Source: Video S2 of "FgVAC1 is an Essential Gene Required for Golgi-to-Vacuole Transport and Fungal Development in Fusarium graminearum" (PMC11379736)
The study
The authors examine FgVac1, a homologue of the yeast tethering protein Vac1/Vps19/Pep7, in this cereal pathogen. They tag it with GFP, compare its location with endosome markers, and test what happens to the fungus when its expression is switched down.

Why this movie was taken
It films the marker RFP-FgRab51 for comparison with Video S1, which shows FgVac1-GFP. FgRab51 is a Rab protein used as an early endosome marker; red is RFP-FgRab51. The cells are vegetative hyphae, probably of the strain that carries both FgVac1-GFP and RFP-FgRab51, grown about 24 h in liquid complete medium; no mutant or drug treatment is mentioned for this movie. It is a single-panel fluorescence time-lapse of 10 frames. The related figure has frames every 2 s, but the interval of this file is not stated. No clock or scale bar is visible in the frames supplied.

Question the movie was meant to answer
How is the RFP-FgRab51 signal distributed in the hyphae, and how, if at all, does it change over time?

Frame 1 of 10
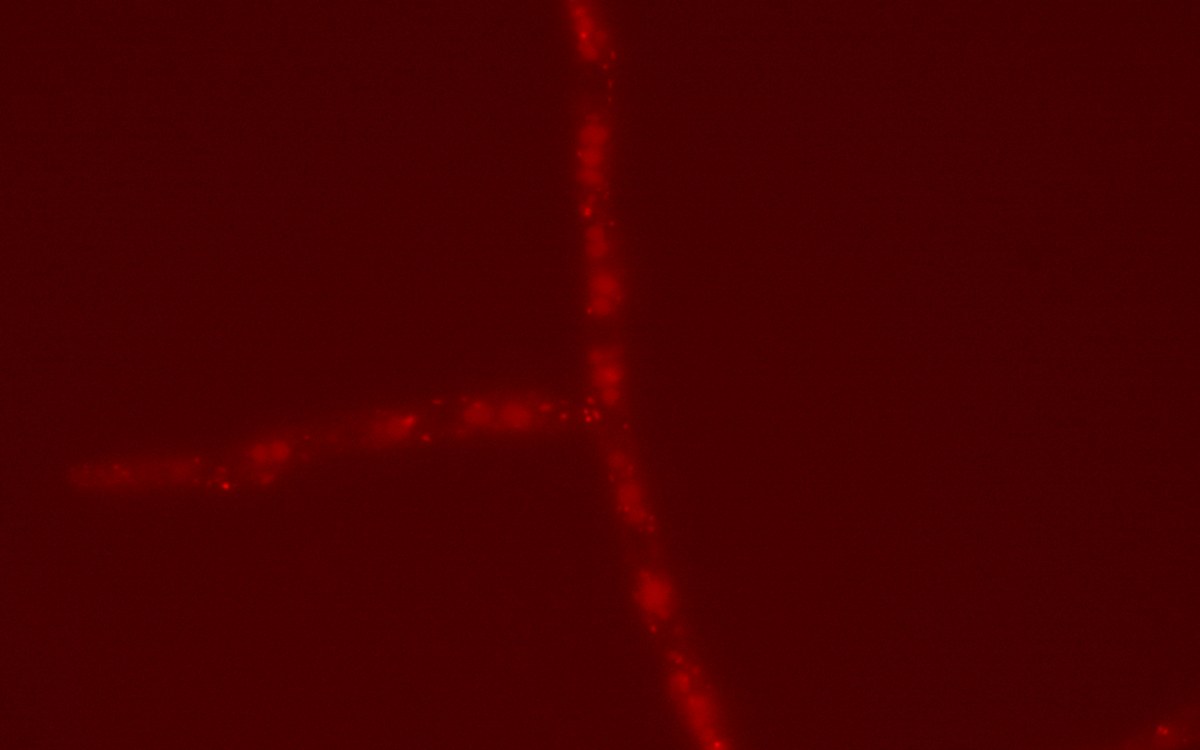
These hyphae are sorting endocytosed cargo, and the marker shows where that machinery sits. FgRab51 is a Rab5-type GTPase. In its GTP-bound form, Rab5 sits on early endosome membranes and recruits effectors. In yeast, the tether Vac1 works with the Rab5 homologue Vps21 and the lipid PI3P to help vesicles fuse with endosomes on the route to the vacuole. In other filamentous fungi, kinesin-3 and dynein carry early endosomes along microtubules in both directions. The movie asks whether FgRab51 compartments behave this way, as a reference for FgVac1-GFP.

At this moment RFP-FgRab51 marks two kinds of structure in a main hypha and its side branch. Small, sharp puncta, the likely early endosomes, are scattered along both, many near the cell edge, with a tight group where the branch joins. Larger round bodies, often in pairs or rows, are filled with more diffuse signal rather than outlined. They are probably vacuoles holding RFP from degraded fusion protein, since RFP tolerates acid and proteases well; without a vacuole or nuclear stain, this remains a guess. Weak haze between them may be cytosolic FgRab51 or out-of-focus light. The puncta show no obvious build-up at the branch's far end. One frame cannot tell which of them are moving.

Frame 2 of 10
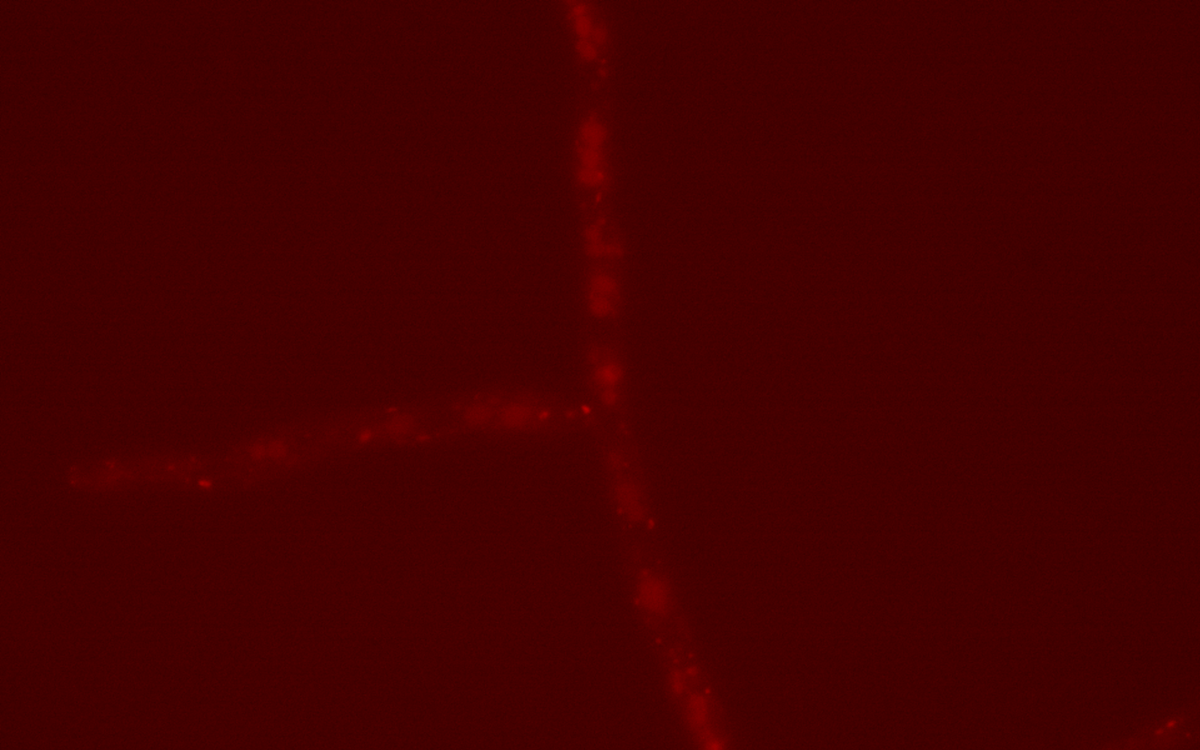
The small FgRab51 compartments are mobile and the large bodies are not, which separates the two populations. Between these frames the puncta rearrange: the tight group at the branch base is reduced to one bright punctum with fainter neighbours, a bright one now sits midway along the branch where none was before, and another near the branch's far end may have shifted slightly outward. The paired round bodies hold their positions in both hyphae, so bulk cytoplasmic flow or stage drift cannot explain the rearrangement.

Selective movement of this kind fits early endosomes carried by motors along microtubules, as in other filamentous fungi, though microtubules are not labelled here. The gaps between frames are too long to match individual puncta securely, so direction and speed remain open, and fusion at the branch base is only one possibility. Large bodies and haze dim together, probably from bleaching, so missing faint puncta need not mean lost endosomes.

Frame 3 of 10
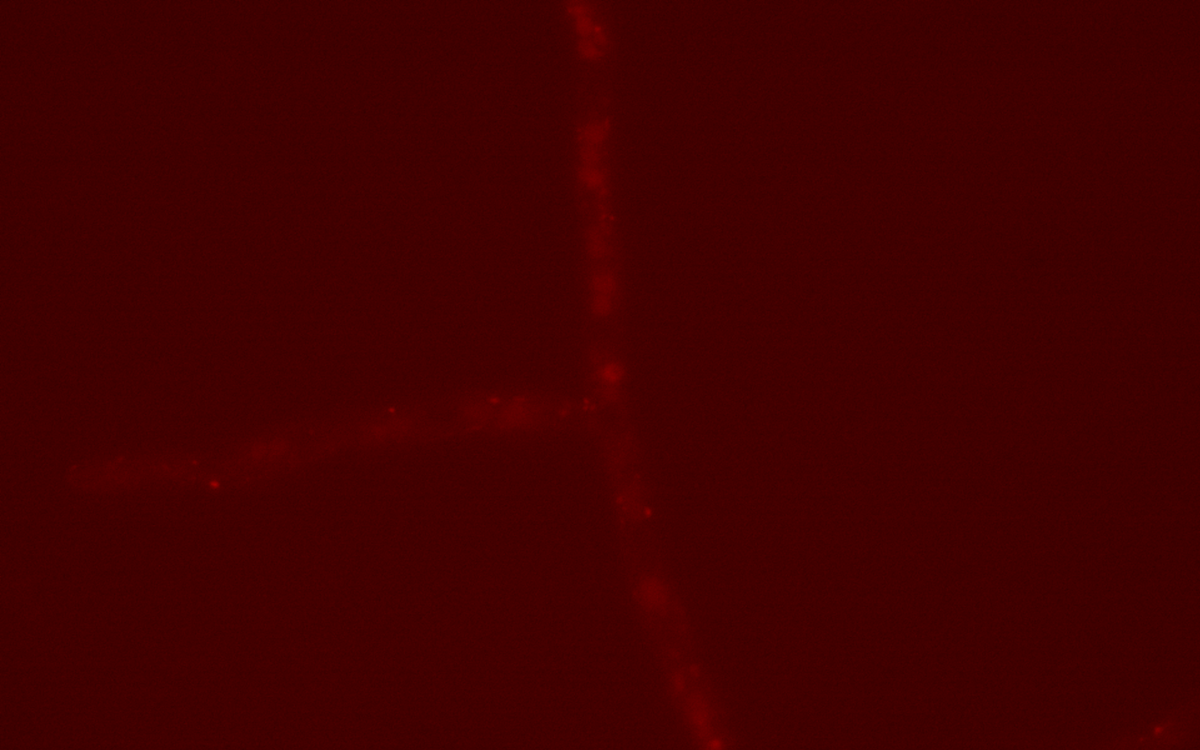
Individual FgRab51 endosomes seem to differ in how far they move: some stay almost in place while others are displaced or replaced. Near the branch's far end, the brightest punctum lies slightly closer to the main hypha than before. If it is the same one, it has reversed the possible outward shift noted earlier. A punctum at the main hypha's edge below the junction also sits slightly nearer the junction, and one midway along the branch has hardly moved. Meanwhile two bright puncta on the branch's opposite edge are gone, and another appears closer to the base.

This mix fits endosomes that alternate runs with pauses or small jitters, as in other filamentous fungi, but individual tracks remain uncertain. At the branch base, a few small, dim puncta replace the bright one. That weakens the fusion idea: chance overlap followed by separation is simpler, though fission or exchange of endosomes is possible. The large bodies stay put, dimming further with the haze, so bleaching may hide faint endosomes.

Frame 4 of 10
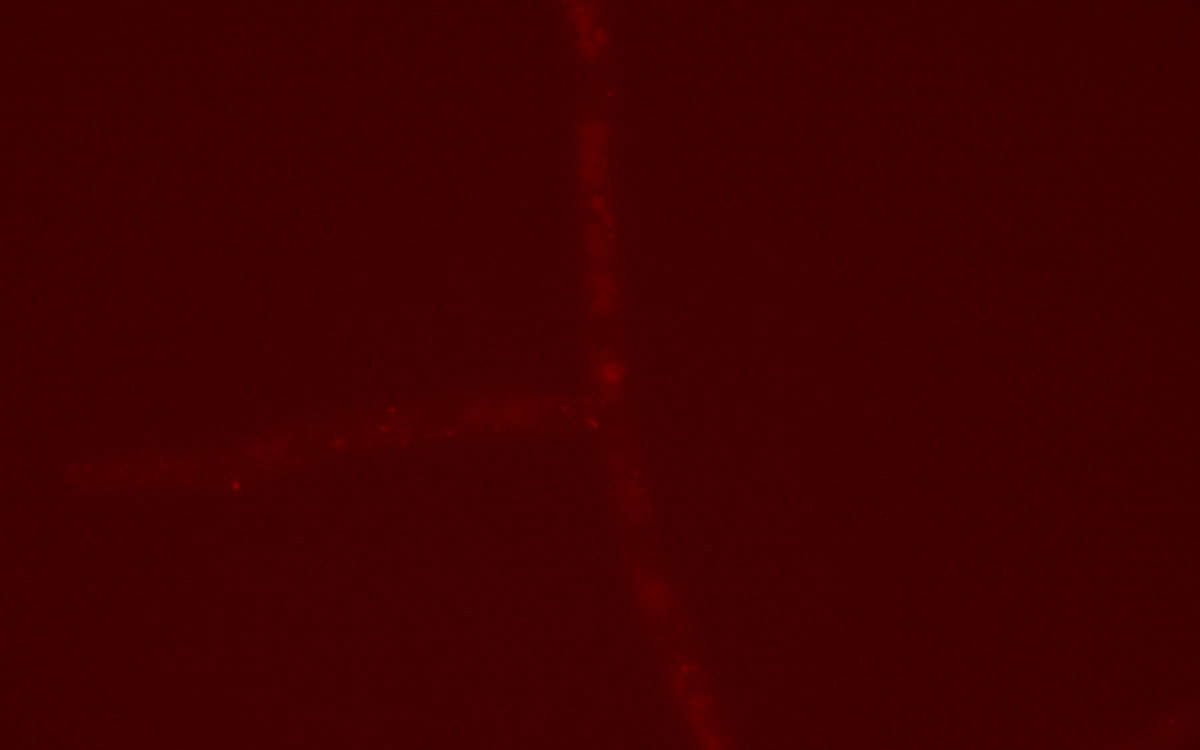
The FgRab51 endosomes keep redistributing without gathering in one place. The brightest punctum in the outer part of the branch again lies closer to the main hypha, by about half a hyphal width. If it is the same endosome, it has made two short steps in the same direction. That is compatible with interrupted motor transport, but two steps are too few to rule out back-and-forth jitter. The motor cannot be named, because microtubule orientation is not shown.

Midway along the branch, one punctum stays put at the edge while several others now lie around it and toward the opposite edge. The bright one nearer the base is gone, as is the one at the main hypha's edge below the junction, apart from a trace. Where the branch meets the main hypha, the small cluster has given way to a short, elongated signal slightly farther along the junction, perhaps touching endosomes, a tubule, or one endosome moving during exposure. A separate punctum just inside the branch stays near its earlier place, so mobile and paused endosomes lie side by side here. The large, probably vacuolar bodies remain in place.

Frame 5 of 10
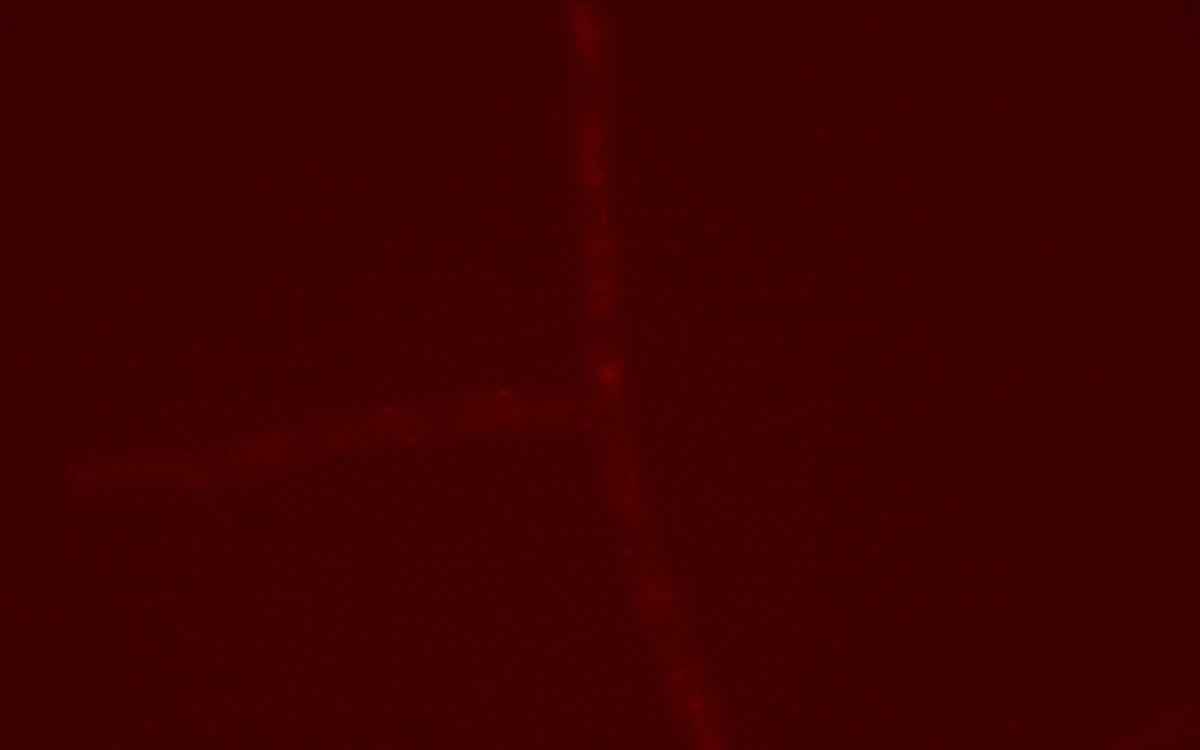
Fixed and mobile FgRab51 endosomes now separate more clearly, because midway along the branch three puncta stay almost in place while neighbours between them and toward the base disappear. The persistent ones may be paused or held near the cortex. The bright outer punctum is gone from its position, and a dimmer one lies nearer the branch's far end. If it is the same endosome, it has reversed direction, so the earlier two-step run toward the main hypha no longer supports steady one-way transport.

Nearer the base, a short, elongated signal appears along the branch's edge, lying roughly lengthwise. It could be an endosome moving during exposure or a small tubule. The elongated signal at the junction has shrunk to a faint spot, and a bent chain in the main hypha has also largely gone, leaving one weak punctum. Such shapes are therefore transient here, which favours motion or brief contact over stable tubules. Bleaching or focus may hide some puncta; the large bodies still hold position.

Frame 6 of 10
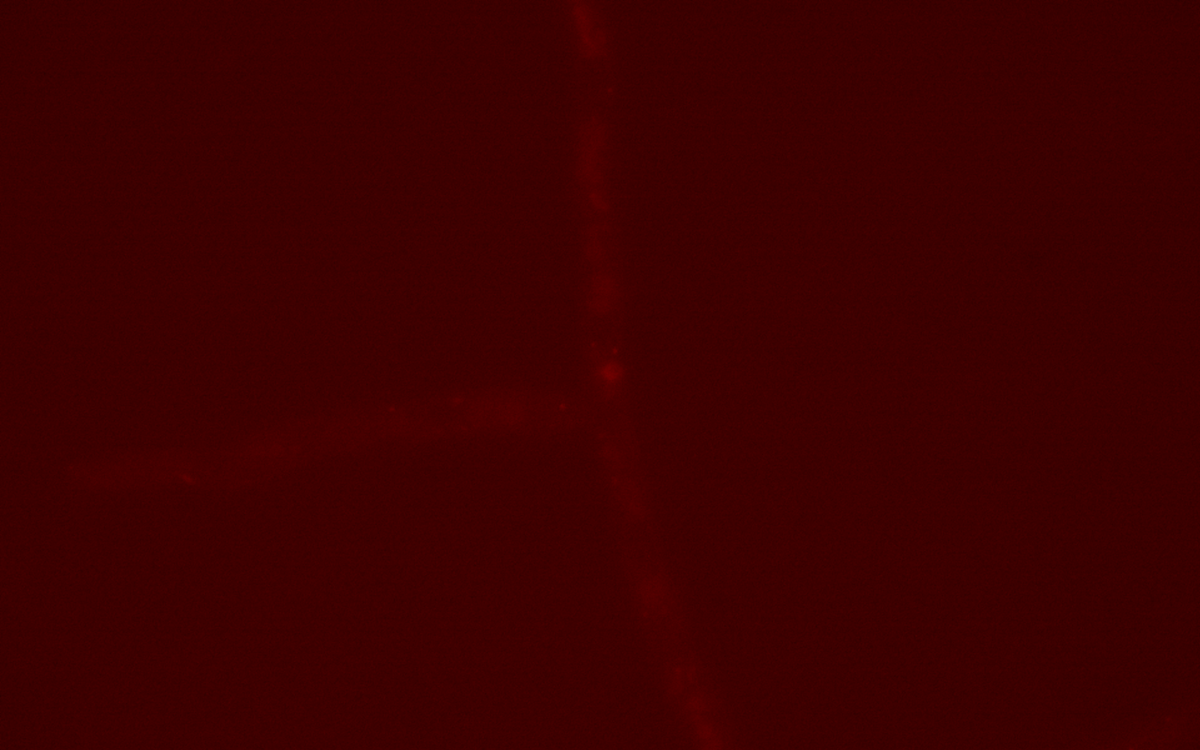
The FgRab51 endosomes seem to switch between staying put and moving, rather than forming a fixed and a mobile class. Of the three puncta that had persisted midway along the branch, only one remains near its place; the two on the opposite edge are gone. My earlier suggestion that all three might be held near the cortex is therefore weakened, and pausing between runs fits better, although bleaching or a focus change could also hide them.

The elongated signal near the base has also gone, while a compact punctum lies farther out along the same edge. If they are the same endosome, it moved outward, and the elongation was probably motion blur. The outer punctum again lies slightly nearer the branch's far end.

In the main hypha, two small puncta now sit beside the stationary round body just above the junction. If that body is a vacuole, delivery is conceivable, but proximity alone shows neither docking nor fusion.

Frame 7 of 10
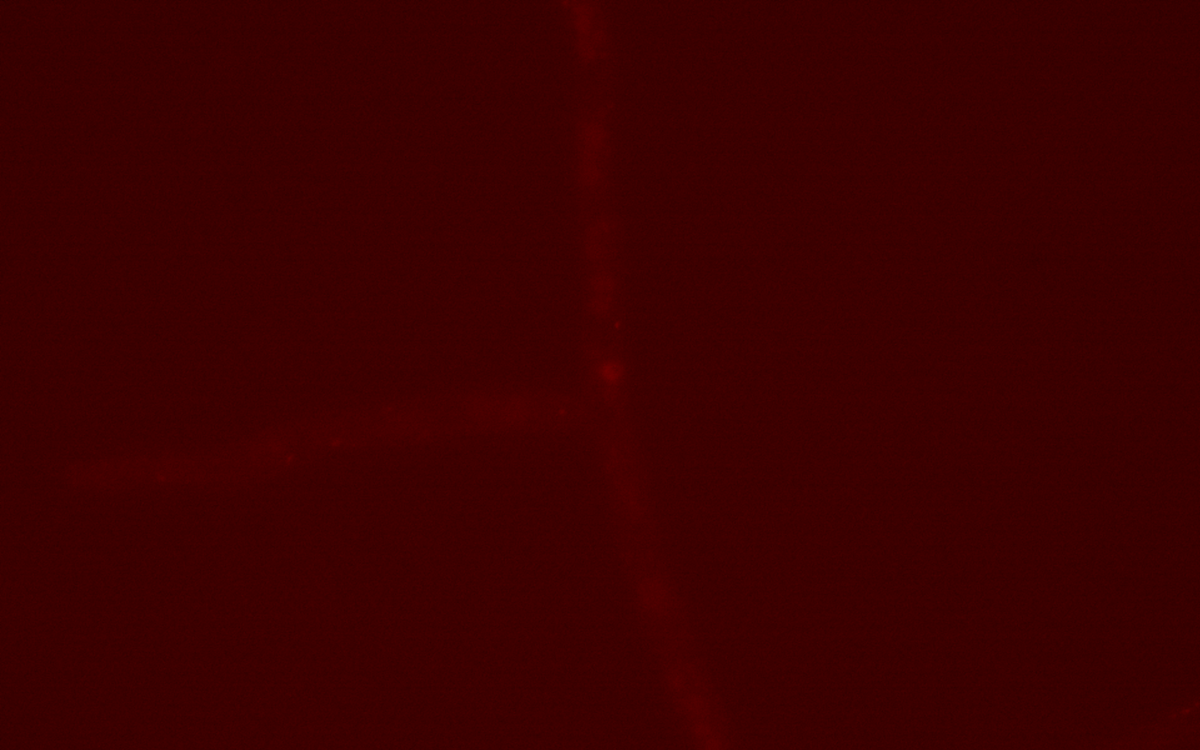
FgRab51 endosomes keep exchanging positions along the branch, while one next to the main hypha's round body seems to have left it. Of the two puncta beside that body, one is gone and a single punctum lies farther away along the same edge. If this is the nearer-edge punctum, it moved off intact, which weakens the idea that both were being delivered to a vacuole. The loss of the other cannot be read as fusion, because the body does not brighten.

In the branch, two bright puncta now sit on the opposite edge, between its middle and outer part. One lies almost where a punctum persisted through frames 4 and 5 and was missing in frame 6, so that site has been reoccupied, either by a returning endosome or by a new one. The other is at a fresh position. The outer punctum is dimmer and lies more than half a hyphal width nearer the branch's far end; if it is the same endosome, it has continued the outward shift of the last two intervals. The one nearer the base is gone. The punctum at the branch base has barely moved, and the last persistent mid-branch one stays but dims. Pauses therefore occur alongside displacements within the same interval, which fits independent motor-driven runs better than shared flow.

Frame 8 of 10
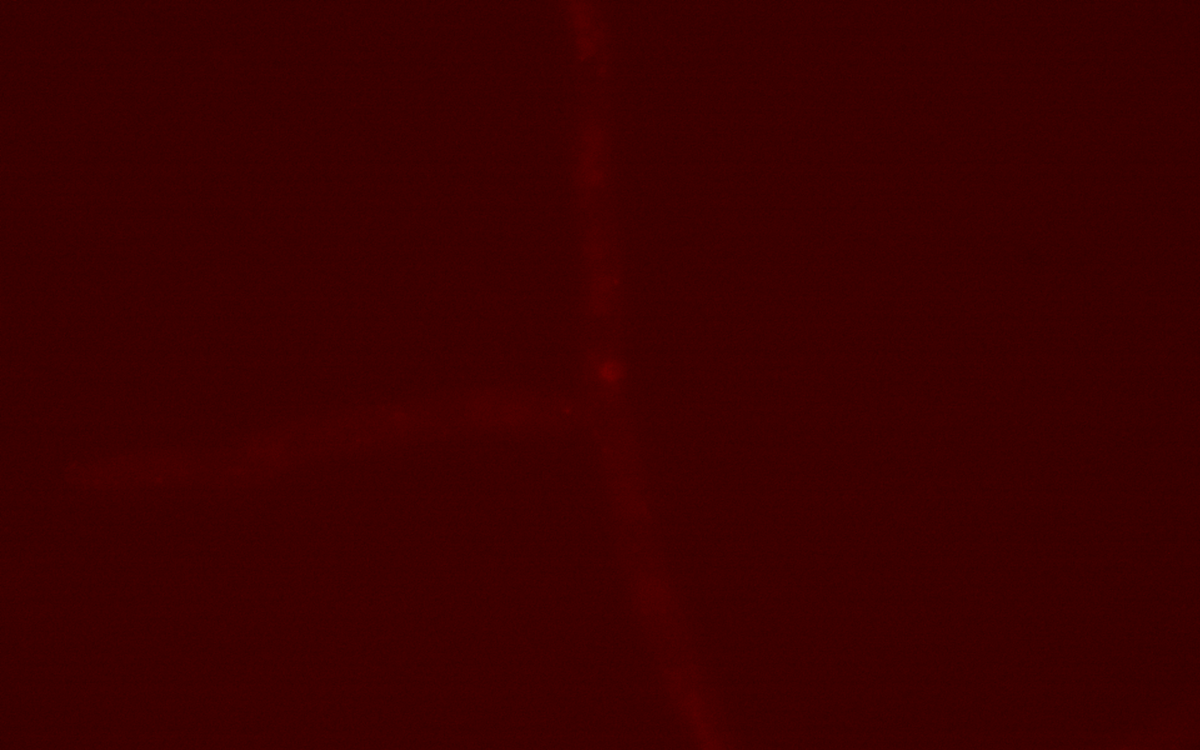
The FgRab51 endosomes that had just appeared on the branch's opposite edge did not stay: both bright puncta are gone from their positions after one interval. A faint punctum on that edge lies a short way toward the junction and could be one of them, displaced, or a dim neighbour that was already there. Bleaching alone is a poor explanation for the loss of both, because the punctum at the branch base remains sharp and the large bodies dim little. The endosomes probably ran on or left the focal plane, though loss of FgRab51 from their membranes cannot be excluded.

The outer punctum is faint but still present almost where it was, so its outward shift has paused. The base punctum shifts only slightly toward the junction, so it is still paused or jittering. The last persistent mid-branch punctum is no longer distinct from the haze.

In the main hypha, the punctum that had seemed to leave the round body is gone from its place, and a dimmer one lies about one hyphal width farther from the body along the same edge. If they are the same endosome, it continued outbound, which again argues against delivery. The round body itself stays put.

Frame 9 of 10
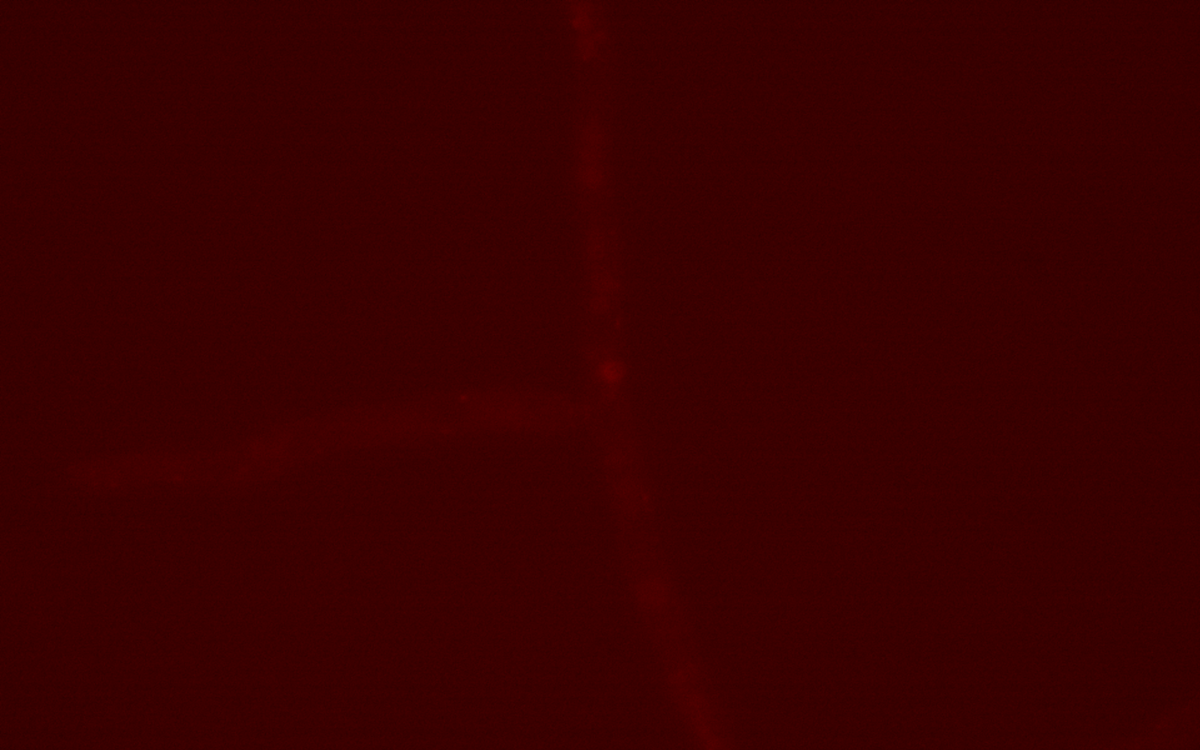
FgRab51 endosomes are still redistributing, and the signal that had paused longest at the branch base has now largely faded: only a faint spot remains almost at its position. Video S1, which shows the same hyphae, still has an FgVac1-GFP punctum there in its ninth frame. The compartment has therefore probably stayed, and bleaching, defocus or loss of FgRab51 explains the fading better than departure. The sharp punctum that appears farther out along one edge of the branch, with a weaker, elongated signal on the opposite edge, is then more likely a separate arrival.

The faint outer punctum lies about half a hyphal width nearer the main hypha. If it is the same endosome, it has reversed again after its outward shift and pause.

In the main hypha, the outbound punctum's position holds at most a trace, and a faint, slightly elongated one lies on the same edge about halfway back toward the round body. If it is the same endosome, it reversed too, so its earlier retreat no longer argues strongly against later contact with that body. Reversals would fit opposing motors, such as the kinesin-3 and dynein used in other fungi [PMC4148197]. The body itself stays put, and no contact is visible.

